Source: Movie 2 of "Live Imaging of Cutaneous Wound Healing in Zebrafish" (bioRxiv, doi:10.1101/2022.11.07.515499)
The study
The authors use a rotary tool with a 1/16-inch bit to make abrasion wounds (about 1.6 mm across) on the left flank of anaesthetised adult zebrafish, between the pelvic and anal fins, and image the same living animals over time.

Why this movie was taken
It follows the skin at the wound at higher resolution than stereoscope pictures. The fish is Tg(actb2:GFP), labelled βactin:GFP; cells expressing the β-actin transgene are green, and before injury the GFP is mostly in the scales. Images are spinning-disk confocal maximum projections, single channel. The parts play one after another and change magnification: stills before injury (wide view, then close-up of the wound site; 0-5 s of the movie), a time-lapse from 0.5 to about 17.6 h post injury in an intubated fish (6-16 s), a high-magnification time-lapse at 18 h (17-19 s), and a still of the wound area at 2 days post injury (dpi; 20-24 s). Frame interval and scale are not given in the text.

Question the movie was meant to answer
What do GFP-labelled cells in and around the wound do after the abrasion, and how does the wound area change over time?

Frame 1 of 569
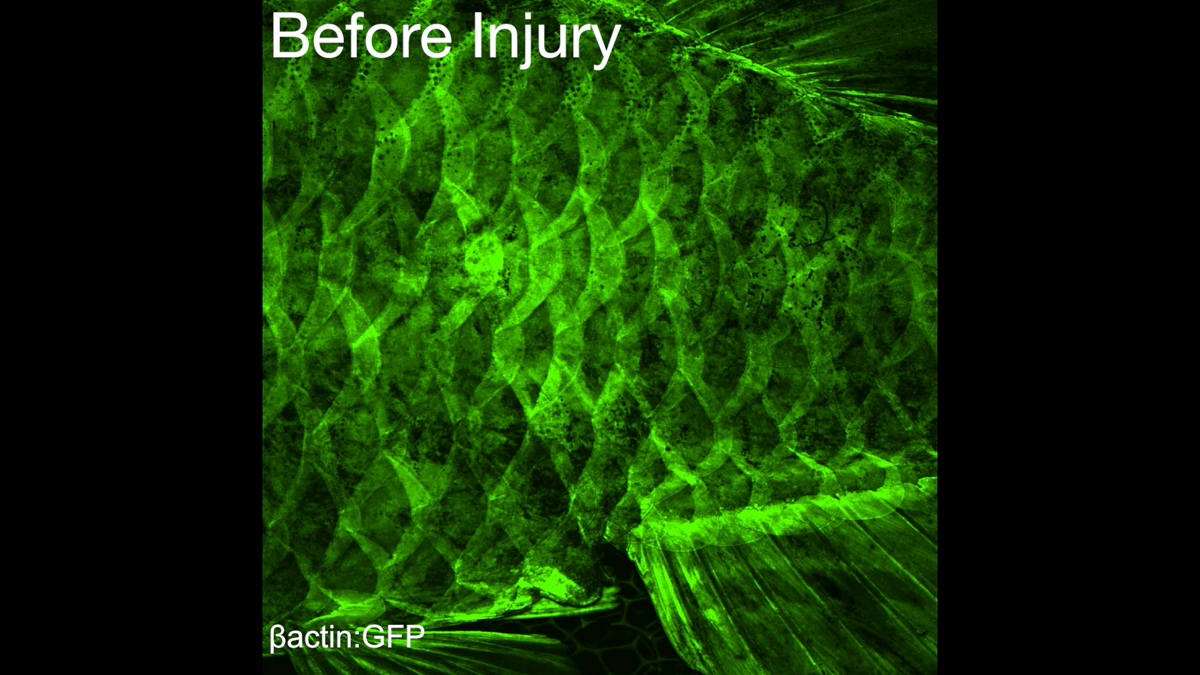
The flank skin of this adult zebrafish is intact and unwounded, a continuous barrier built over overlapping scales. Each scale is a thin bony plate made and maintained by osteoblasts, anchored in a dermal pocket, with its exposed rear part covered by a thin, multilayered living epidermis that keeps water and microbes out. The β-actin:GFP transgene marks cells in which its promoter is active. Here its signal traces the scales in regular, staggered rows, strongest in curved bands that probably mark scale margins and zones of overlap, where labelled layers stack in the projection. The fin rays and the anal fin base are also labelled. Small dark spots on some scales are probably pigment cells blocking the fluorescence.

One rounded patch on the mid-flank is much brighter than its neighbours; it could be a regenerating scale or locally high transgene expression, but a still cannot tell these apart. Expression is therefore uneven even before injury, so brightness alone will not report damage.

The abrasion will be made on the flank between the pelvic and anal fins, stripping surface tissue. In fish skin generally, neighbouring keratinocytes rapidly migrate to cover such gaps, and leukocytes arrive within hours. The experiment asks which labelled cells respond, and how the wound area changes.

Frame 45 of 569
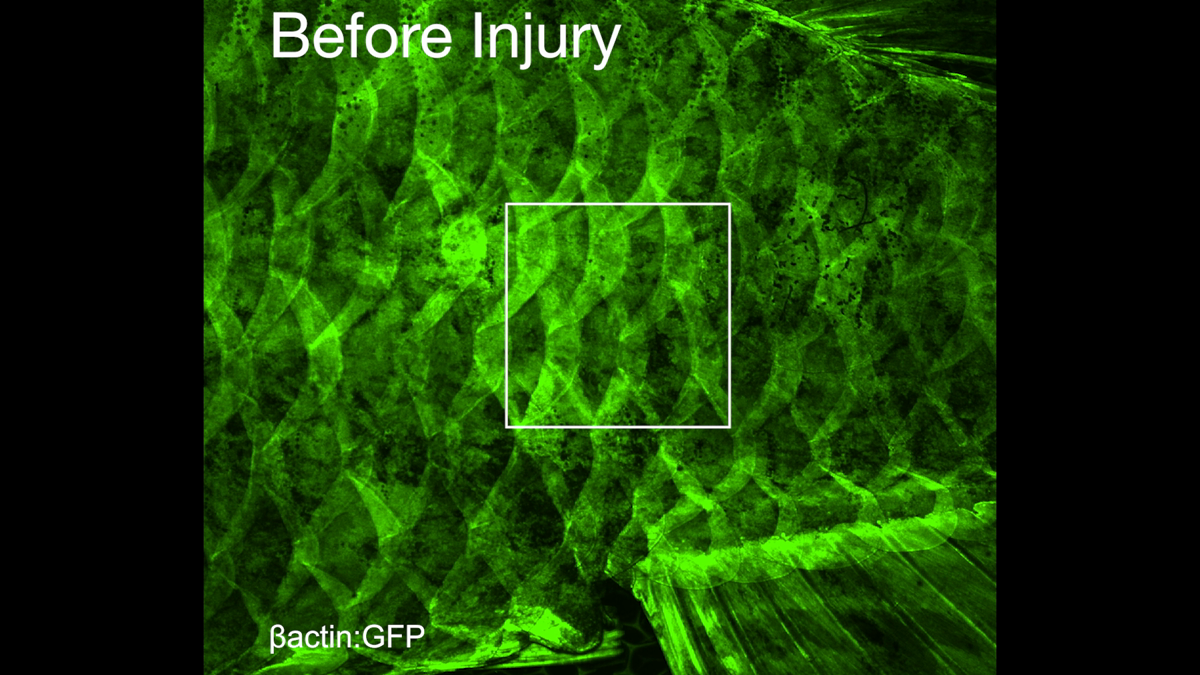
The skin has not changed: this is the same uninjured flank, enlarged, and every scale keeps its place and relative brightness. What is new is the box marking the site to be followed, just above and ahead of the anal fin and just behind the unusually bright patch, which lies outside it.

Inside the box, several overlapping scales carry continuous, curved GFP bands with dimmer areas between them, and no gap or torn margin is visible. An abrasion here would therefore probably cross several scale territories, damaging the epidermis and possibly removing scales along with the osteoblasts that line them. Because GFP before injury sits mostly in the scales, losing them should leave a dim area, and labelled cells appearing there later could have moved in or newly raised their transgene expression; only tracking could separate these. Dim areas already exist in intact skin, so darkness alone will not define the wound.

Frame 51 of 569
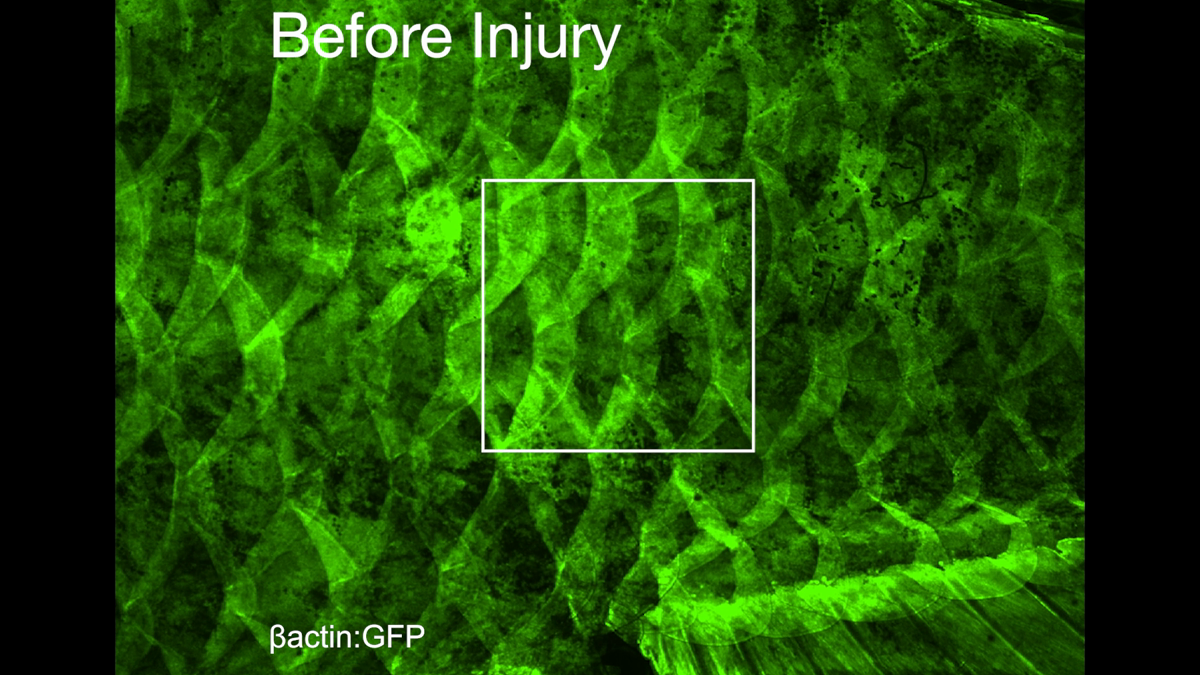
The skin did nothing measurable over this interval. The view is enlarging a single still of the uninjured flank, so the scales, the pigment spots and the marked site grow in proportion and keep their relative positions and brightness. It therefore says nothing about whether cells move in resting skin, and cannot serve as a motion baseline for the wound.

The enlargement does modestly support reading the bright bands as scale overlap. Along the anal fin base, small scales end in rounded free edges lying over the roots of the fin rays, and on the flank the curved bands meet and cross in a repeating lattice, as expected where neighbouring plates and their GFP-expressing cell layers stack. The bands are thus probably brighter partly because more labelled tissue is projected there, not only because each cell expresses more GFP. After abrasion, a broken lattice would be a better sign of scale loss or displacement than dimming alone.

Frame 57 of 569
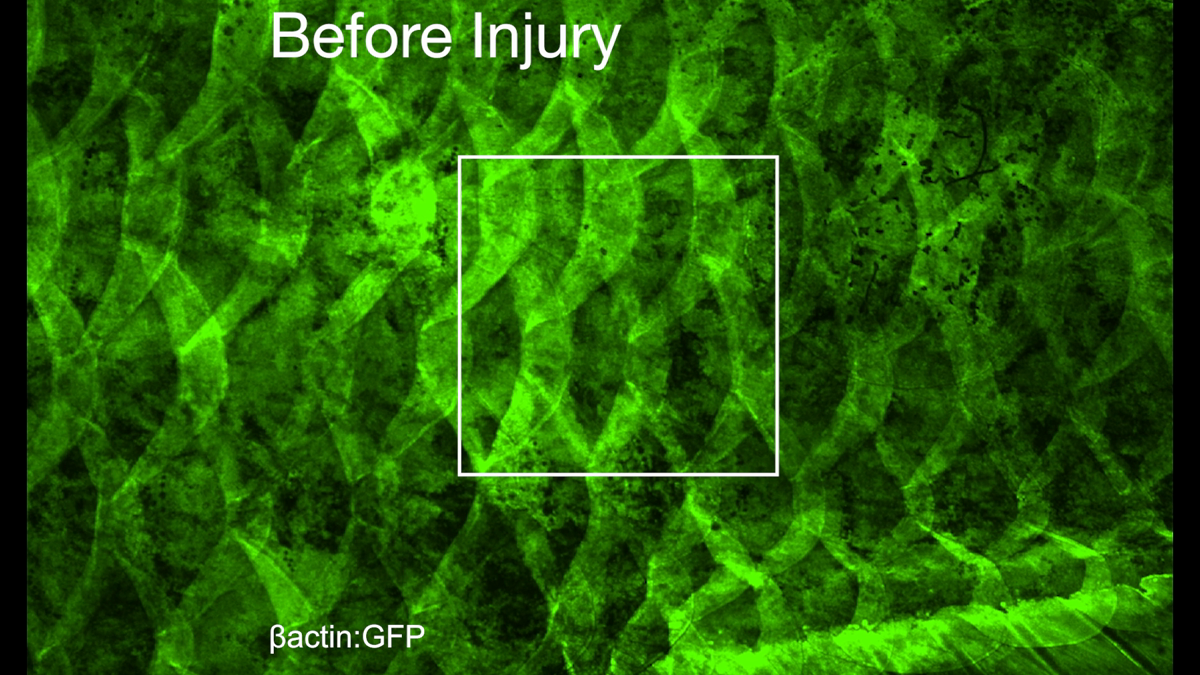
The skin is still unwounded and did not change: this is the same still, enlarged further, with every scale, pigment spot and bright patch keeping its place relative to the others. No cell behaviour can be read from it.

The larger view adds some support for the stacking explanation of the lattice. Ahead of the marked site, two GFP bands cross, and the signal rises abruptly in a straight-edged wedge confined to the crossing, while each band alone is dimmer. Overlapping labelled layers adding together in the projection would give such a sharp step. A local rise in transgene expression would more likely follow cell boundaries, though a folded or tilted scale edge could also produce the wedge. After injury, then, a shifted or lifted scale could brighten a spot without any cell raising its expression or moving in.

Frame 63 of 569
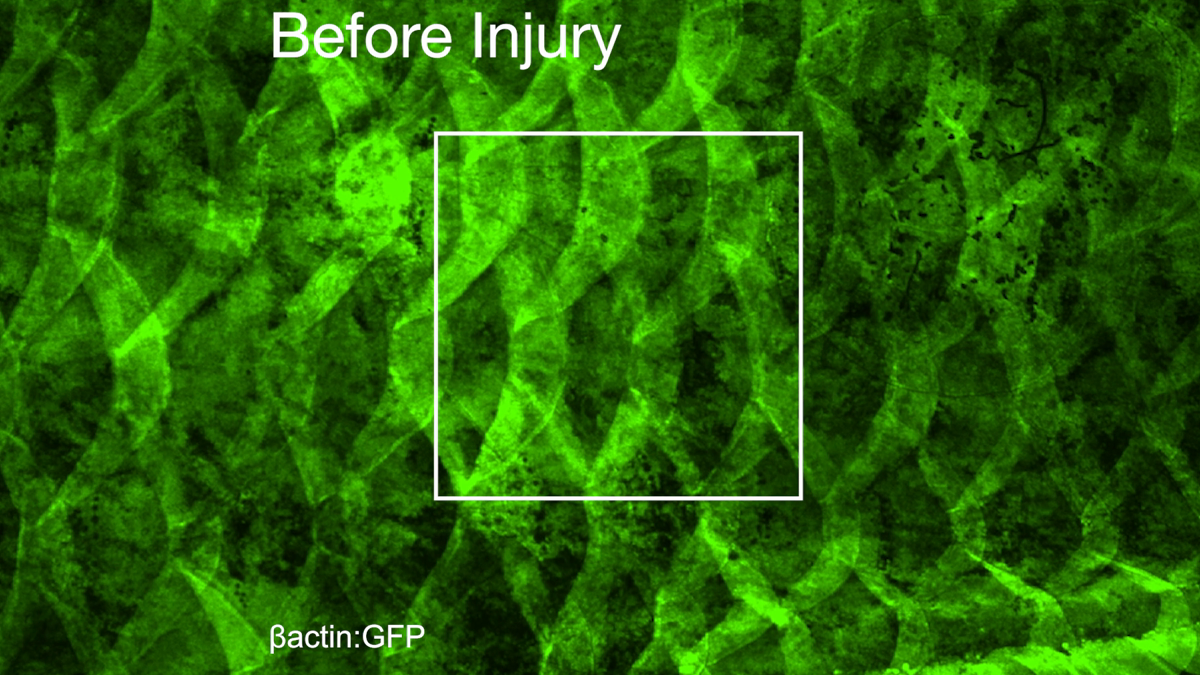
The skin is still uninjured and did nothing here: this is the same still, enlarged further, and the scales, pigment spots and bright patch all keep their arrangement, so no migration or change in expression can be inferred.

The closer view sharpens one open question. The bright patch ahead of the marked site has a compact, rounded outline, is clearly smaller than the neighbouring scale territories and carries small dark spots, probably pigment cells. In zebrafish generally, a regenerating scale starts as a small disc of proliferating, matrix-making osteoblasts, so its size and strong GFP would fit a young replacement scale. A local cluster of other high-expressing cells would look similar, and a single channel cannot identify osteoblasts. If it is a young scale, resting adult skin was already replacing a lost one before the abrasion, and a similar bright disc appearing in the wound later could mark scale regeneration rather than epidermal closure.

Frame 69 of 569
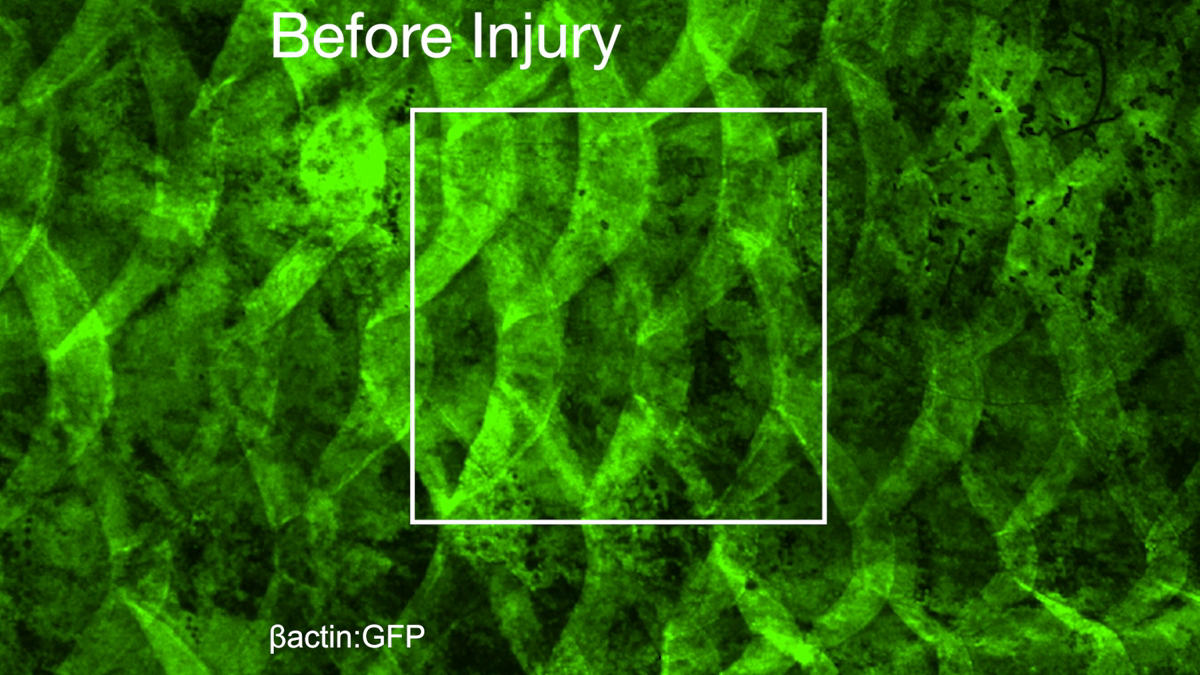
The skin is still intact and has not changed: the same still is enlarged further, and the scales, bright patch and dark spots keep their relative positions, so no movement or change in GFP can be inferred.

The closer view suggests that the dark spots may not all be pigment cells, as earlier notes assumed. Behind the marked site they are irregular and often elongated, as expected of melanophores, whose melanin absorbs light from labelled tissue beneath. Along the ventral edge of the site, many are smaller, rounder and closely spaced within labelled tissue, giving it a perforated look. These could be contracted pigment cells, but also unlabelled cells in a GFP-positive layer, such as mucous cells or keratinocytes with a silent transgene; one channel cannot separate these. If some are unlabelled skin cells, part of the epidermis is invisible here, and a dark area after abrasion could already be covered by cells without GFP.

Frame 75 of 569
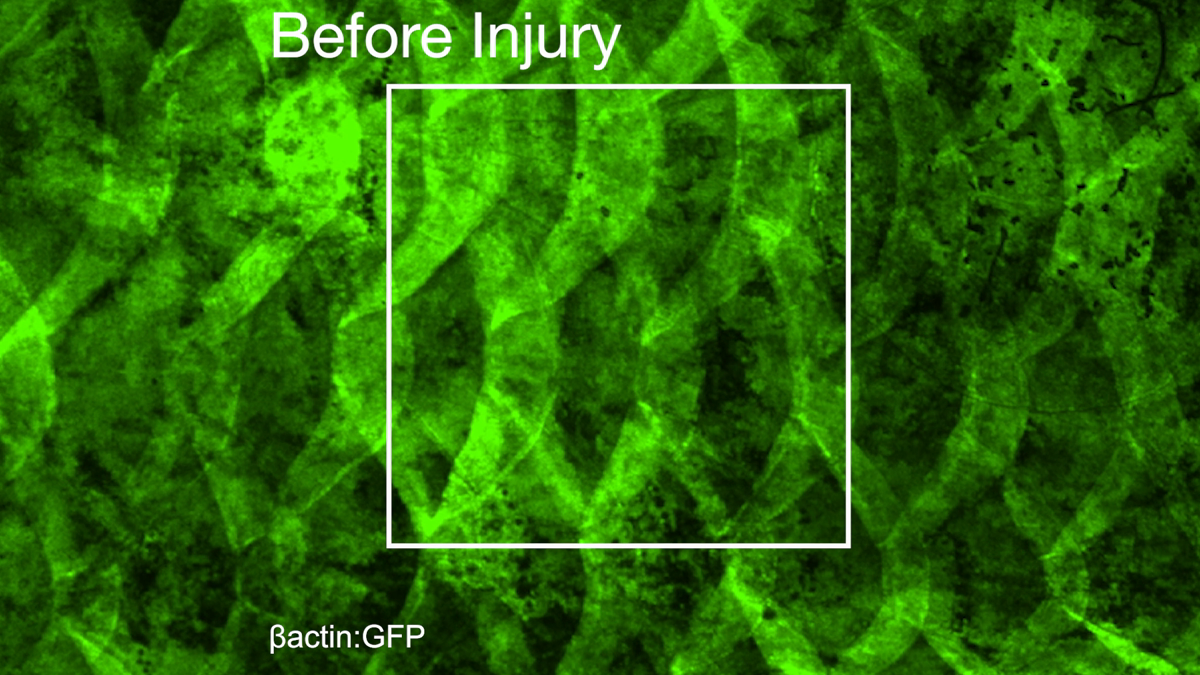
The skin is still intact and did nothing here: the same still is enlarged further, and the scales, dark spots and bright patch keep their places relative to one another, so neither movement nor a change in transgene expression can be inferred.

The closer view refines what counts as normal at the wound site. Most dim areas there are smoothly bounded by scale bands, but one toward the rear has a ragged outline and almost no GFP, although no scale around it looks displaced. Pigment cells shading the tissue, or a patch of cells with a silent transgene, could each explain it. A ragged dark area later would therefore not by itself prove that tissue was torn away. The bright patch is probably near detector saturation across much of its area, so its uniform look does not show that its cells express GFP equally, and its identity as a young scale remains a guess.

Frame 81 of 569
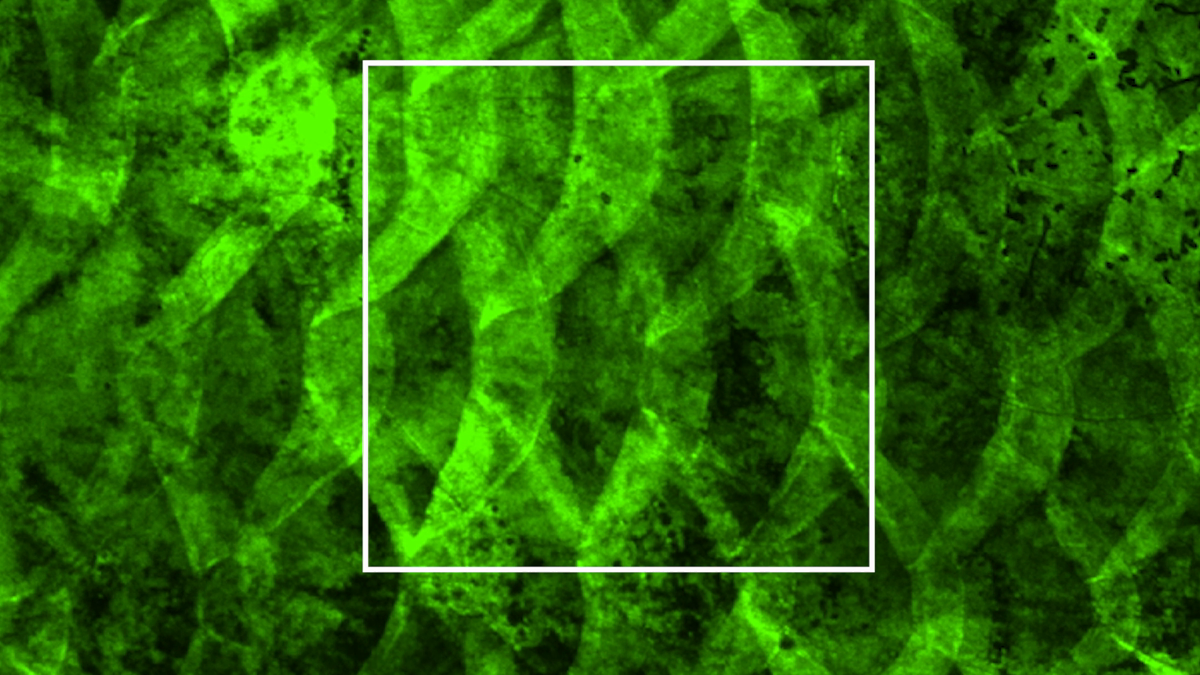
The skin is still intact and did nothing over this interval: the same still is being enlarged, and the scales, dark spots and bright patch keep their positions and brightness relative to one another. Neither migration nor a change in transgene expression can be inferred.

The enlargement does show that labelling within a band is not smooth. The oblique band just below the bright patch has a fine, mottled mesh of brighter and dimmer points, as might be expected if it is a sheet of small cells expressing GFP at different levels. Osteoblasts lining the scale or overlying keratinocytes could each give this texture, and so could the scale's own surface relief or image noise; no cell borders are resolved. If the mottling is cellular, resting skin already mixes bright and dim cells, so scattered bright cells after abrasion would need to be tracked before being called newly arrived or newly activated.

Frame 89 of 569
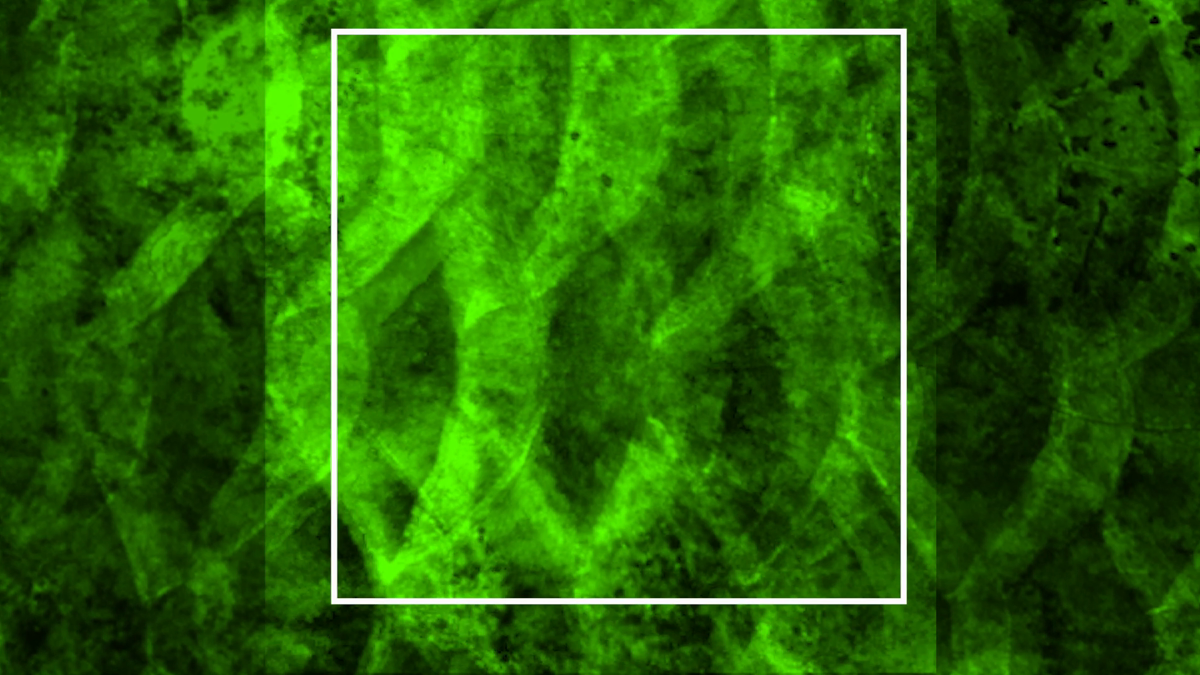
The skin is still uninjured and no biological change can be read here, because the wide still is dissolving into a closer view of the same site. The apparent loss of GFP from scales outside the central field, and the gain within it, stop at straight edges that cut across scales and the bright patch, so they are blending rather than altered expression.

The two views show largely the same lattice: the broad curved bands and the V-shaped junctions near the ventral edge persist, which supports treating them as stable scale anatomy. Toward the rear, some bands look doubled and the ragged dark area partly filled. Imperfect alignment, or a small shift in the fish or its scales between exposures, could cause this, so it is not evidence that cells entered the gap. The fading part of the bright patch stays flat between its dark spots, supporting the earlier suspicion that detector saturation hides differences among its cells.

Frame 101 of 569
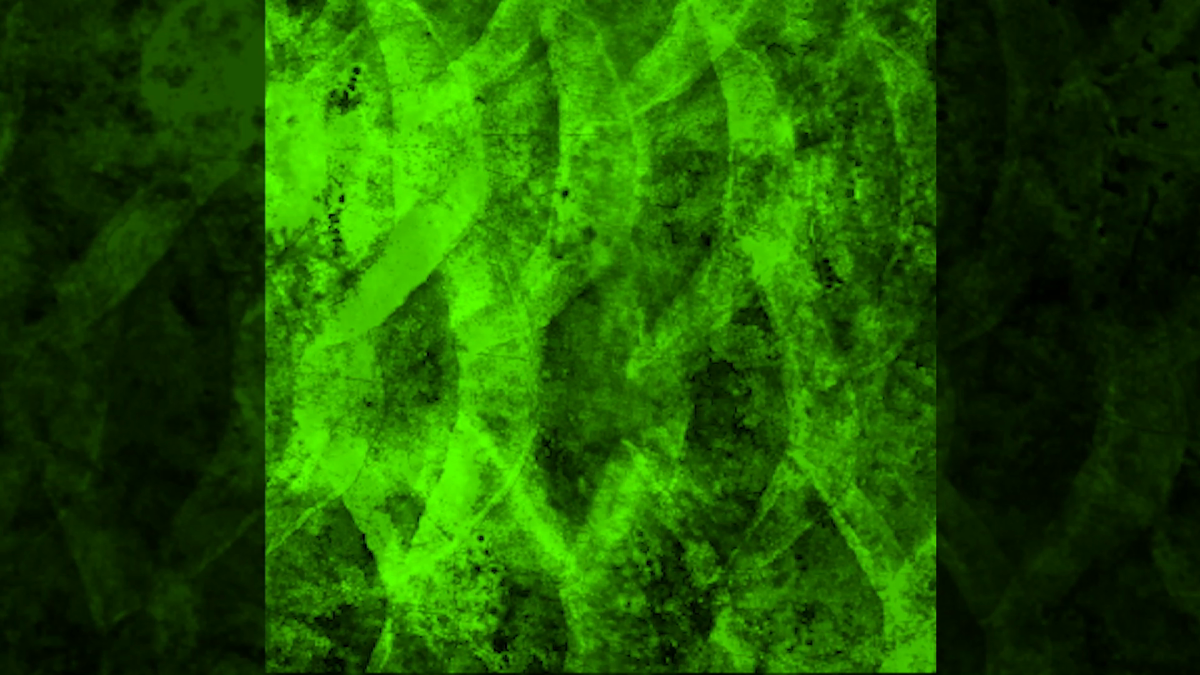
The skin is still intact and nothing happened in it: the dissolve into the closer pre-injury still is about two-thirds complete, so the GFP gain at the site reflects the new image, not raised expression.

With less of the old view mixed in, most scale bands resolve as single strips with thin, brighter edges, as expected where scale margins and their cell linings are seen edge-on or folded. The doubled bands noted earlier were therefore probably blending and imperfect alignment. The ragged area toward the rear is still dim; the faint, granular GFP across it could be weakly labelled cells, but about a third of the old view is still mixed in and could supply it. The row of small dark spots near the front of the site and the rounder ones along its ventral edge remain consistent with pigment cells or unlabelled skin cells. The smooth oblique band may be saturated, in which case later brightening there could go undetected.

